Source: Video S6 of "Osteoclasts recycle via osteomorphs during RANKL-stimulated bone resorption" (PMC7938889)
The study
The authors use intravital two-photon microscopy through the tibia of anaesthetised mice to follow the behaviour and fate of osteoclasts, the large multinucleated cells that resorb bone. The mice are irradiated recipients of mixed bone marrow from two donors: LysM-Cre tdTomato (red, LYSM+ myeloid lineage cells) and Blimp-1-GFP Rag1-/- (green, BLIMP1+ cells, which include osteoclasts and natural killer cells). Cells carrying both colours (yellow to orange) are taken as osteoclasts; red-only cells include monocytes/macrophages.

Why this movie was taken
As a reference for deliberately induced osteoclast death (on-screen title: laser-induced OC apoptosis). A near-infrared laser (840 nm) irradiates a small region. One panel, red and green channels merged; a white box, labelled in the late frames, marks the region of interest. The clock is hh:mm:ss, from 00:00:00 to about 05:30:20; scale bar 40 µm. The moment of irradiation, and whether this mouse received soluble RANKL, are not stated for this movie.

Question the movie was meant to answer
What happens to an irradiated osteoclast and to the cells around it, and when?

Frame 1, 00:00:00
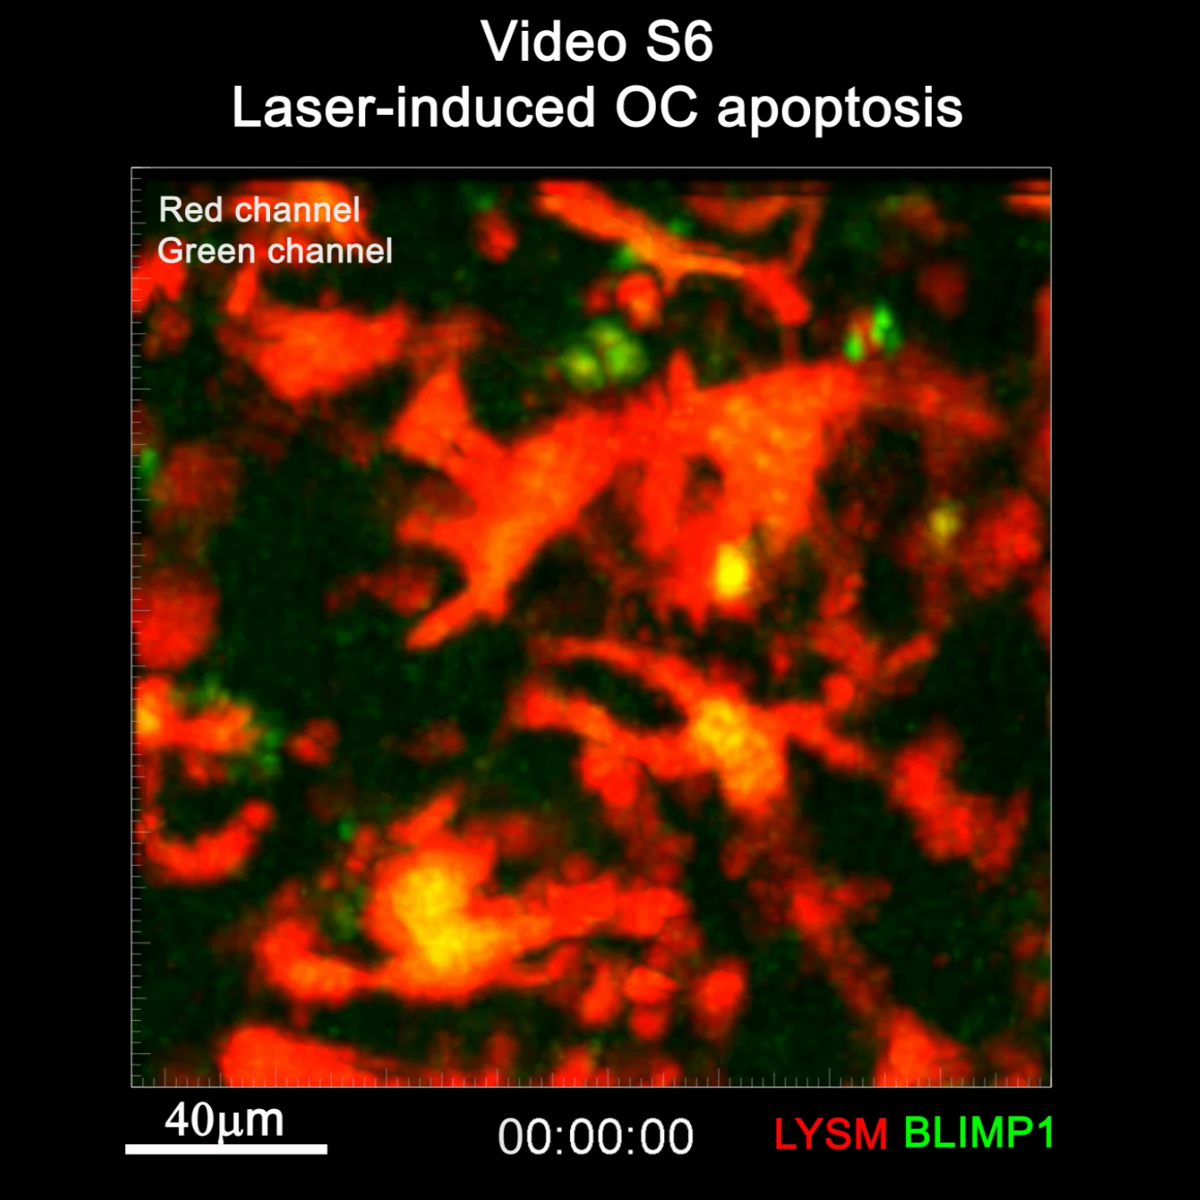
Osteoclasts and their marrow neighbours lie against the inner bone surface here, and the large osteoclasts still look intact. Osteoclasts form when myeloid precursors fuse under M-CSF and RANKL. Attached to bone, they seal off a patch and dissolve it with acid and proteases such as cathepsin K. In this chimera, LYSM-tdTomato and BLIMP1-GFP come from different donors, so a cell carrying both has most likely mixed cytoplasm by fusion, although engulfed material or overlap in depth could mimic this.

The central osteoclast spans roughly 120 µm with broad, tapering arms and patchy GFP within its tdTomato-filled body, though it could be several touching cells. Two more osteoclasts below it carry stronger GFP in their bodies, and slender processes extend toward neighbours. Small, rounded LYSM+ cells are probably monocytes, macrophages or neutrophils. The compact GFP-rich cells beside the central osteoclast may be NK cells, since the Rag1-/- donor supplies no T or B cells. The bright double-positive spot at its lower margin could be a small cell or concentrated cell material.

The experiment asks how an osteoclast dies after laser injury and how its neighbours respond. No osteoclast is clearly shrunken or fragmented, so this serves as the baseline, although whether irradiation has already happened is unknown.

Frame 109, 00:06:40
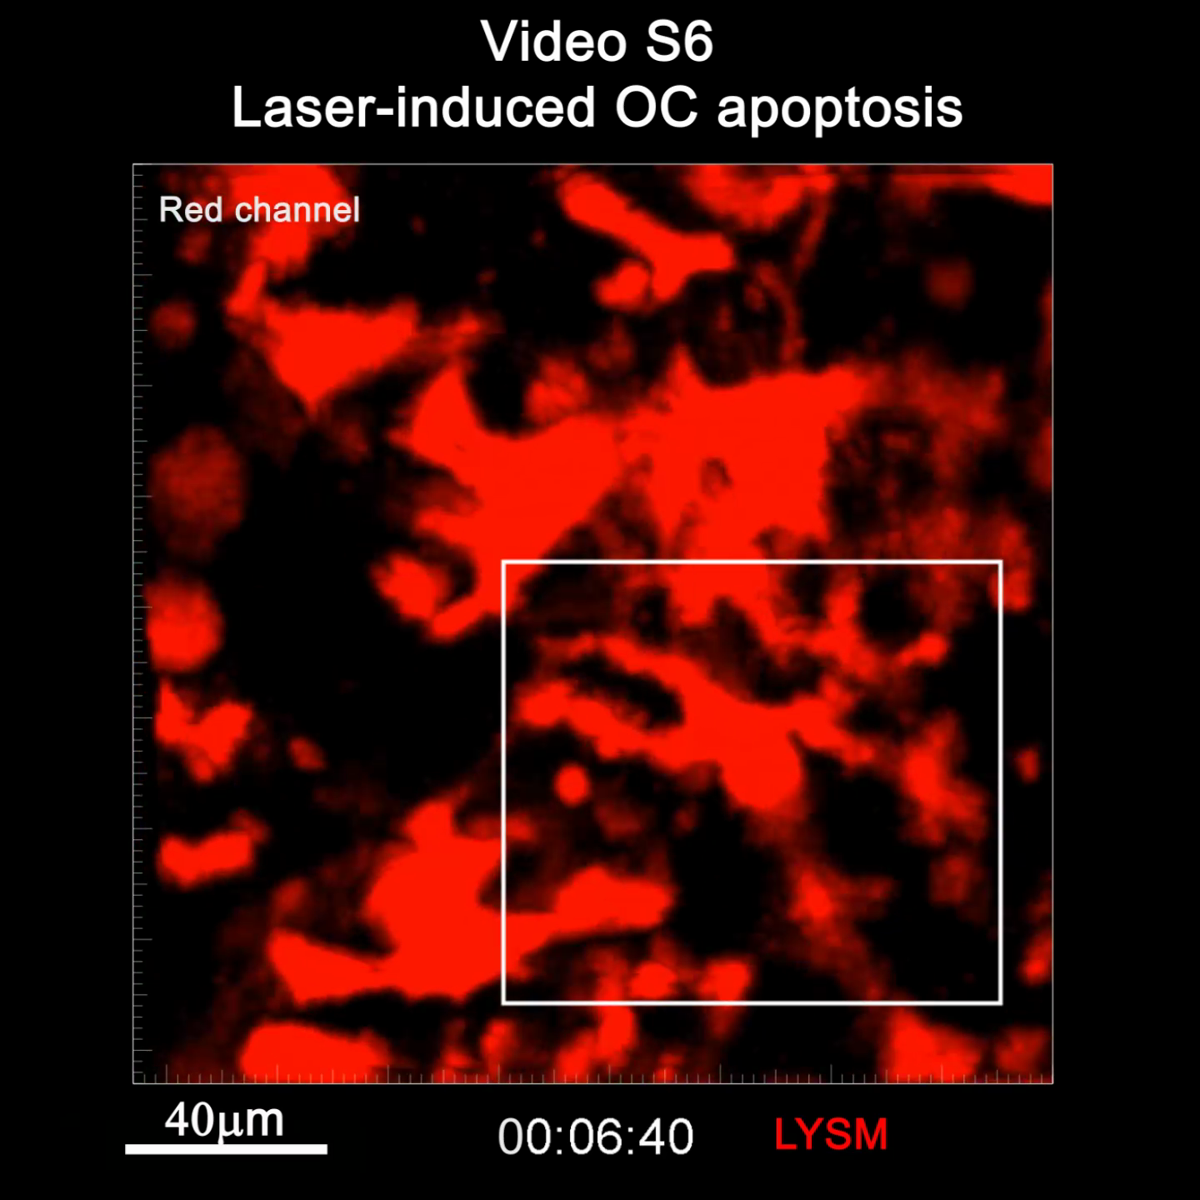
The boxed osteoclast, probably the laser's target, still holds its body and branching arms, so death has not become visible within these first minutes. If irradiation has already happened, its membrane and cytoskeleton have not yet collapsed. Apoptosis usually needs time for caspases to dismantle the cell, whereas gross laser rupture would be expected to spill tdTomato quickly.

Elsewhere the osteoclasts also look stable. The uppermost one loses sight of the far end of its long arm at about 5–7 minutes, but a thin curved strand comes into view beside it over the same minutes, so a small change in depth explains this better than retraction. The two halves of the large central body stay joined by a bridge only slightly dimmer than the rest, which leaves open one broad osteoclast or two touching ones. Small rounded LYSM+ cells have shifted position, including one now distinct below the boxed osteoclast's arm, probably ordinary myeloid traffic.

Only tdTomato is shown here, so the missing BLIMP1-GFP is not evidence of lost expression or departed NK cells.

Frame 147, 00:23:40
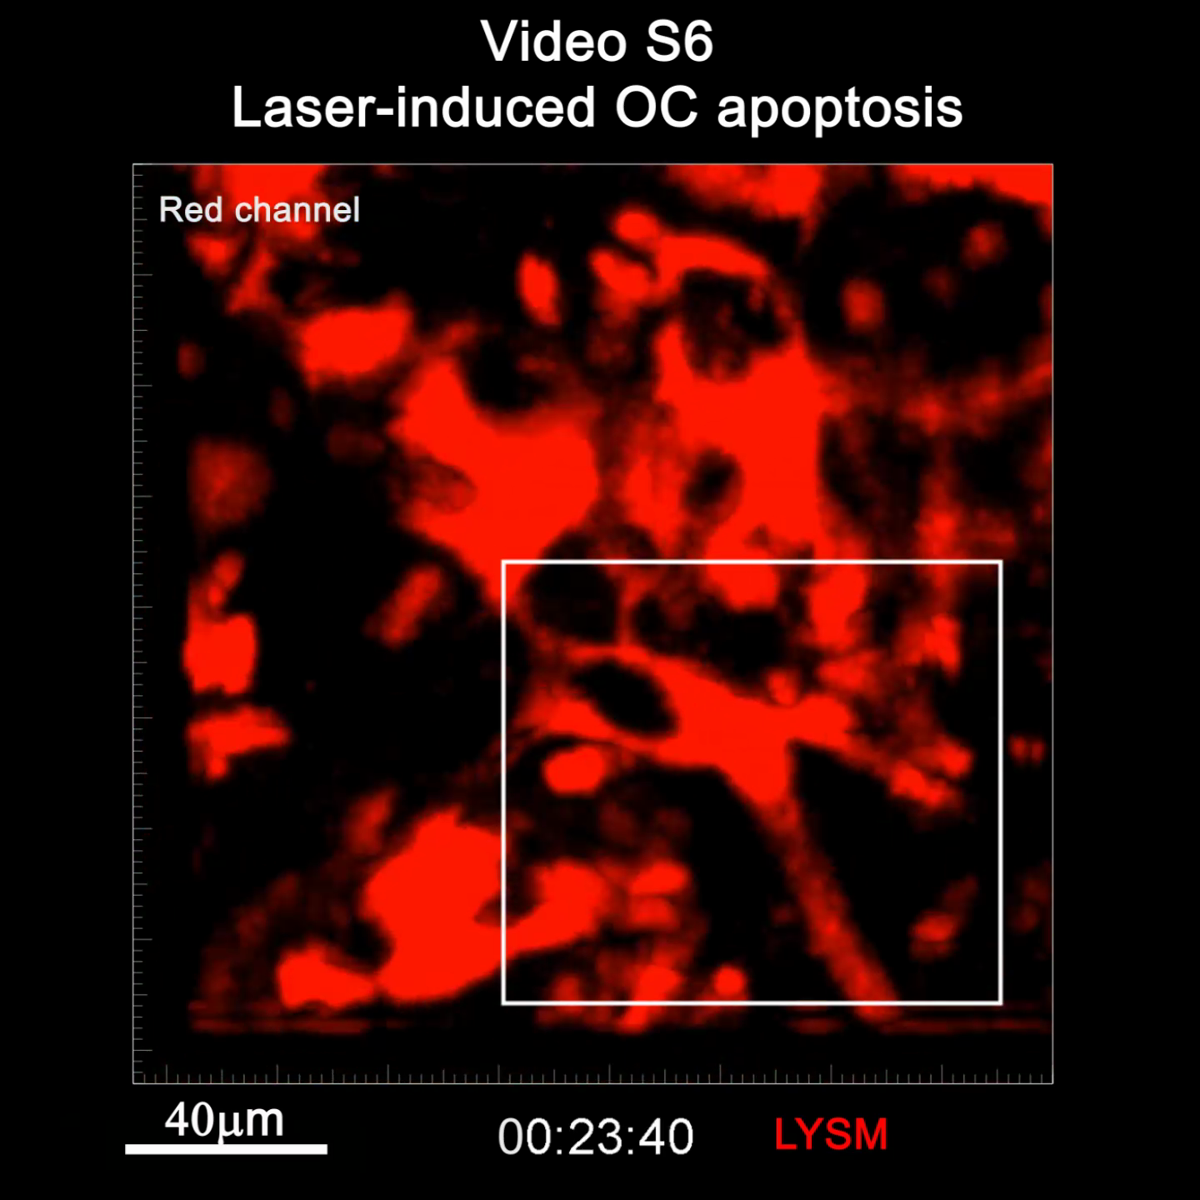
The boxed osteoclast is still alive in form: it keeps its tdTomato and its arms rather than shrinking or blebbing. The rounded bulge on its lower side becomes the root of a long, straight process, but this is probably not new growth. A dim, uneven line of LYSM signal already ran along the same path at the start, reaching a bright foot about 65 µm from the body; it brightens and smooths from about 10 minutes, as if the process were coming into view while the tissue drifted. It may attach the osteoclast to bone or to a neighbour. The forked arms now nearly close around a dark gap, possibly an unlabelled cell or a vessel.

Rounded LYSM+ cells are more numerous beside its arms and near the osteoclast below, mostly within the last minute. Neutrophils or monocytes move fast enough to arrive that quickly, perhaps toward injury, but the whole view changes abruptly at the same moment, so cells coming into depth explain this at least as well as recruitment.

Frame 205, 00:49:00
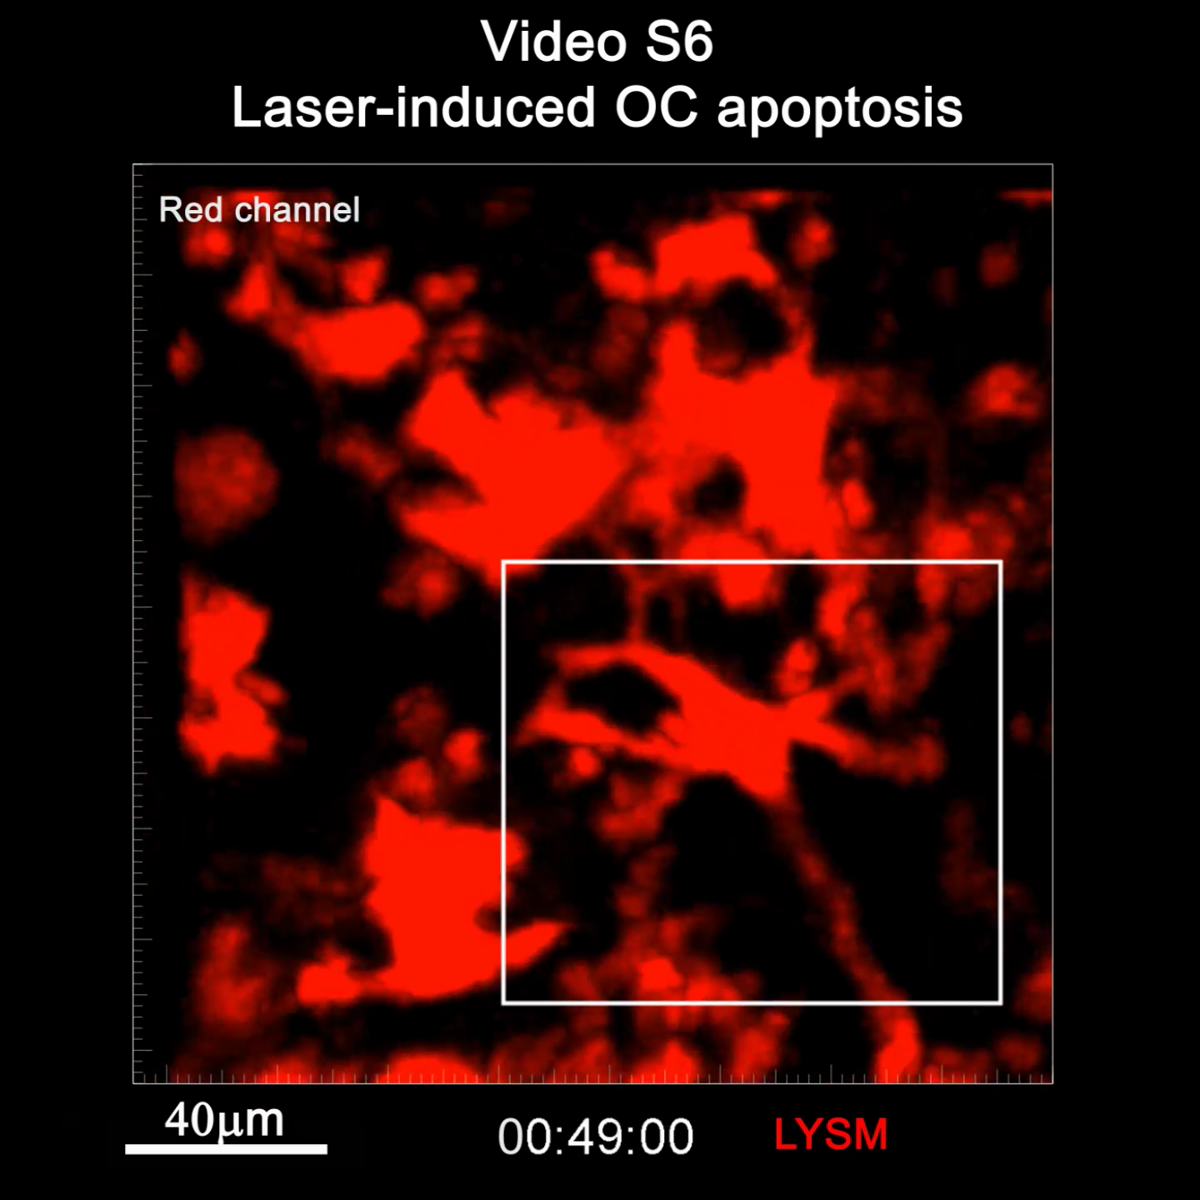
The boxed osteoclast remains structurally intact at 49 minutes, with no blebbing, rounding or fragmentation. It keeps its tdTomato-filled body, the arms around the dark gap and the long process, so its membrane is still holding in cytoplasm. Either irradiation has not happened yet, or its damage has not reached the stage at which caspases dismantle the cell. The process can again be followed to its foot, at least 65 µm away, once tissue that had drifted out of the image returns; it has neither grown nor withdrawn.

Small LYSM+ cells keep moving. The group between the two lower osteoclasts thins and rearranges by about 40 minutes, while one rounded cell stays beneath the boxed osteoclast's arm. This turnover looks more like myeloid patrol than sustained recruitment to injury. The rounded cell at the lower osteoclast's arm tip, which looked joined to it earlier, separates clearly and is gone by the end, so contact there did not visibly lead to fusion. The lower osteoclast keeps both its arms.

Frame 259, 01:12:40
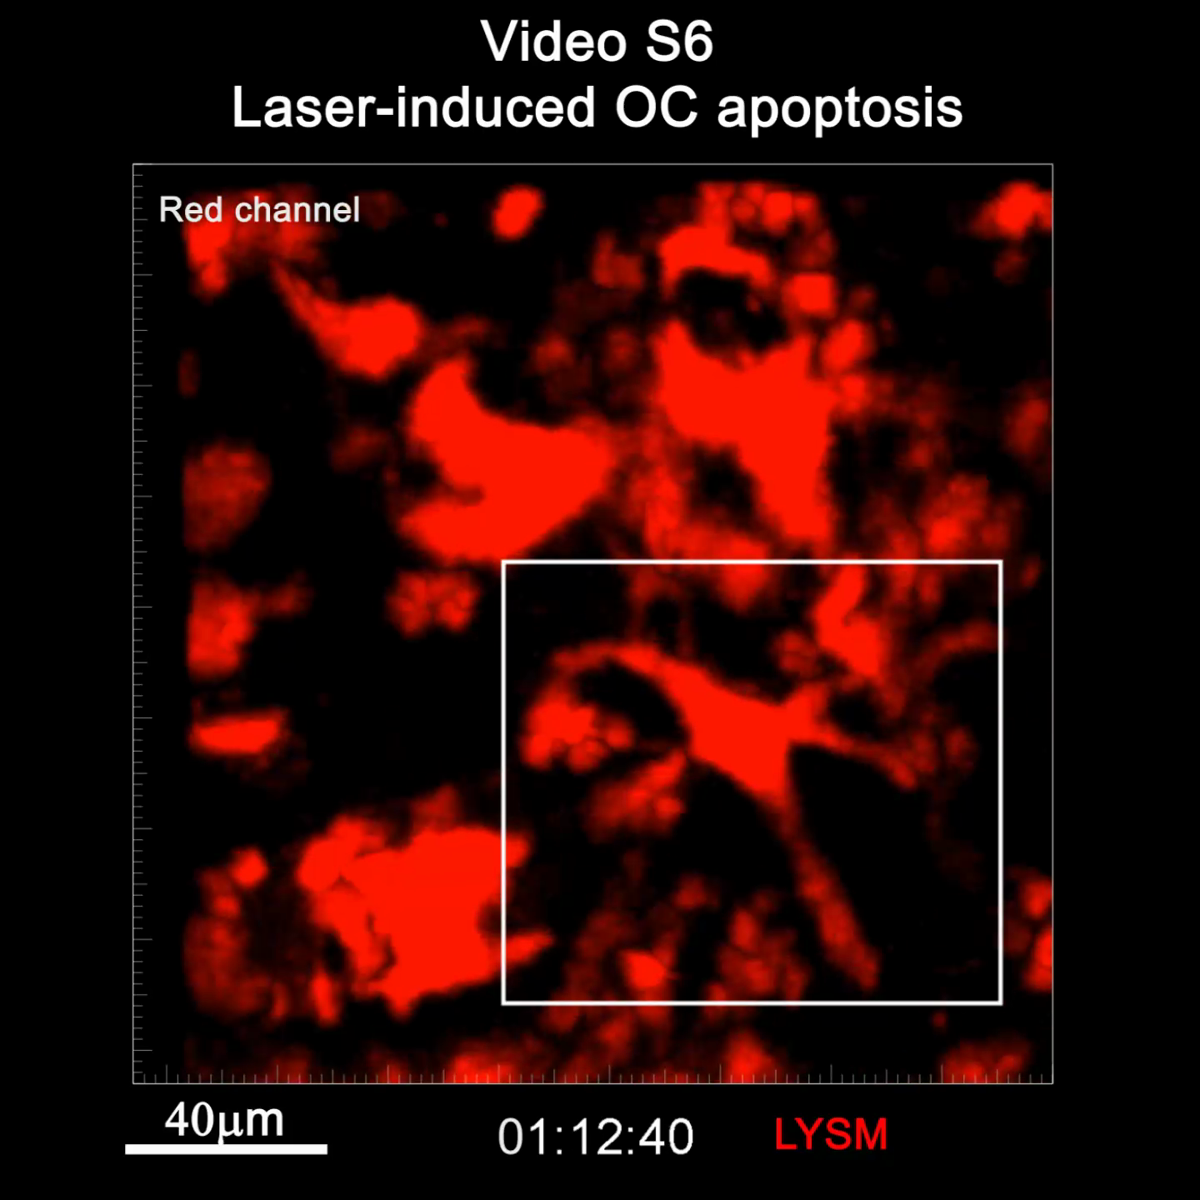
The boxed osteoclast is losing its outer arms while its body stays intact, the first change that could be early injury. Its lower forked arm, half hidden by small cells from about 53 minutes, loses continuity by about 64, leaving a lobed LYSM+ cluster where its tip had been. The long process shortens from about 65 to 45 µm, mostly by 64 minutes. Loss of adhesion and actomyosin contraction could produce both changes, but osteoclasts also retract arms when they move, and a focal shift could hide the process's tip. The lobes may be arm fragments or small myeloid cells, because both carry tdTomato.

Rounded LYSM+ cells gather under that arm at about 53 minutes, before it breaks up, and thin out by 61. Others then collect along the lower osteoclast's side away from the box, forming a lumpy margin by 72 minutes. They are probably neutrophils or monocytes clustering, although protrusions from the osteoclast remain possible. These local gatherings weaken my earlier reading of simple patrol, but the one outside the box does not point specifically to laser injury.

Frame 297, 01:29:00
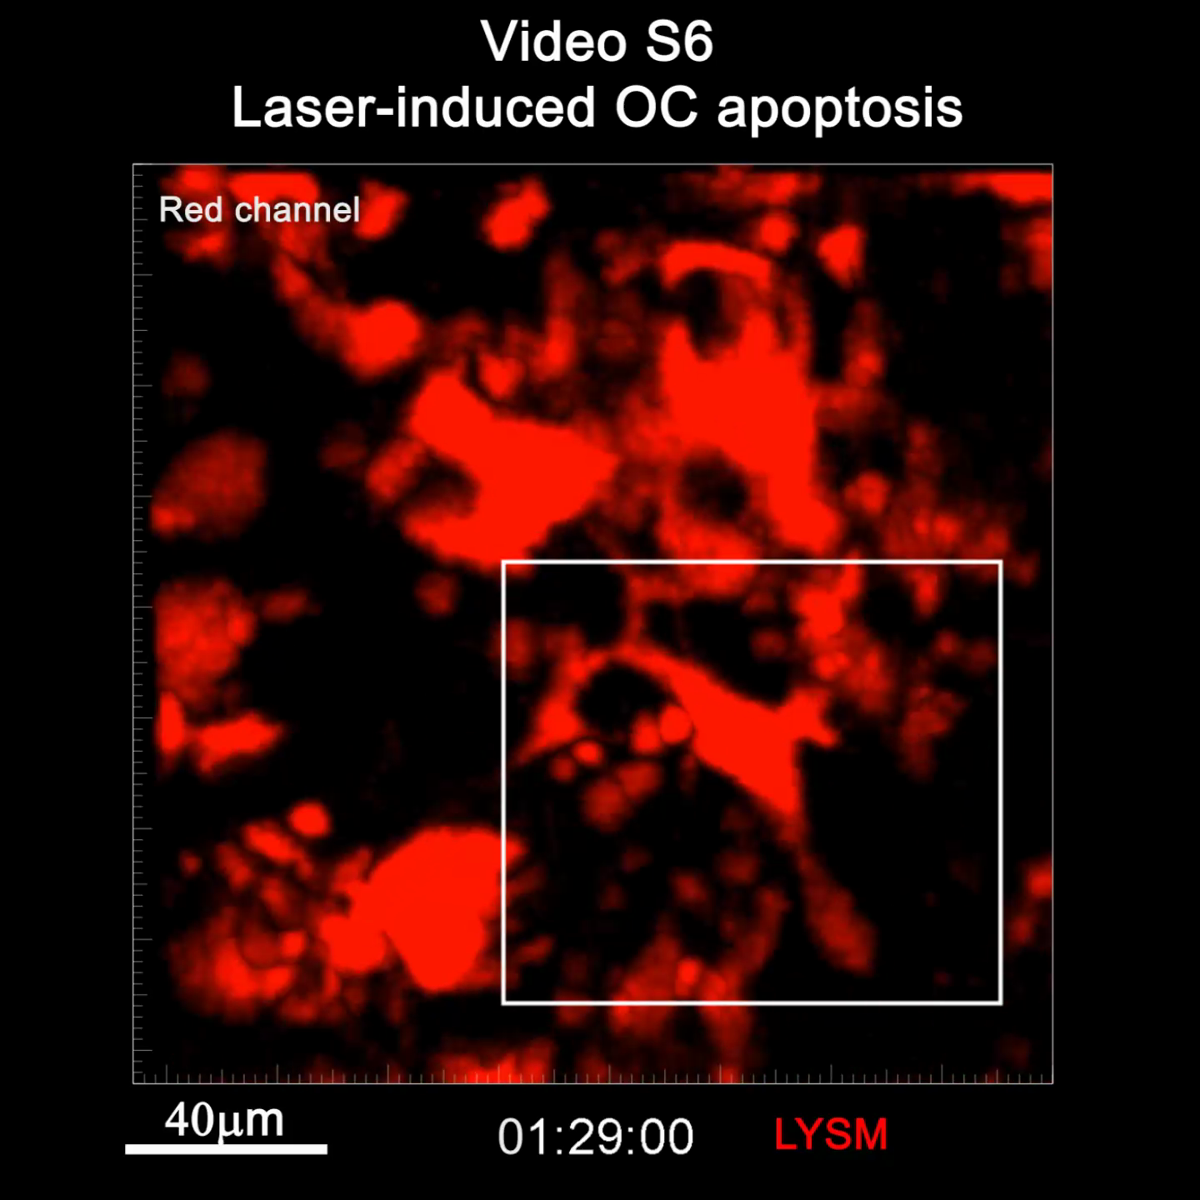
Rounded LYSM+ cells crowd and cross the boxed osteoclast, which still shows no overt apoptosis. At 84 minutes two of them touch its margin facing the upper osteoclasts; within two minutes that margin swells into a peak and settles, a lump then pushes out of the opposite margin at about 88, and the outline is smooth again at 89. Cells squeezing past or under the osteoclast fit this better than blebs, which would not be expected to follow a visiting cell from one side to the other, though their path beneath the body cannot be seen.

The lobes beneath its curved arm separate into bodies roughly 6–7 µm wide that keep changing position, with two against the cell body at the end. They are more likely small myeloid cells than arm fragments, perhaps probing the osteoclast. Its side arm shortens, and the end of its long process draws in from about 45 to 40 µm.

LYSM+ cells against the lower osteoclast peel away, form a separate elongated group by about 80 minutes, condense by 87 and loosen again at 89. Such reshuffling suits motile neutrophils or monocytes and argues against the protrusions I allowed earlier.

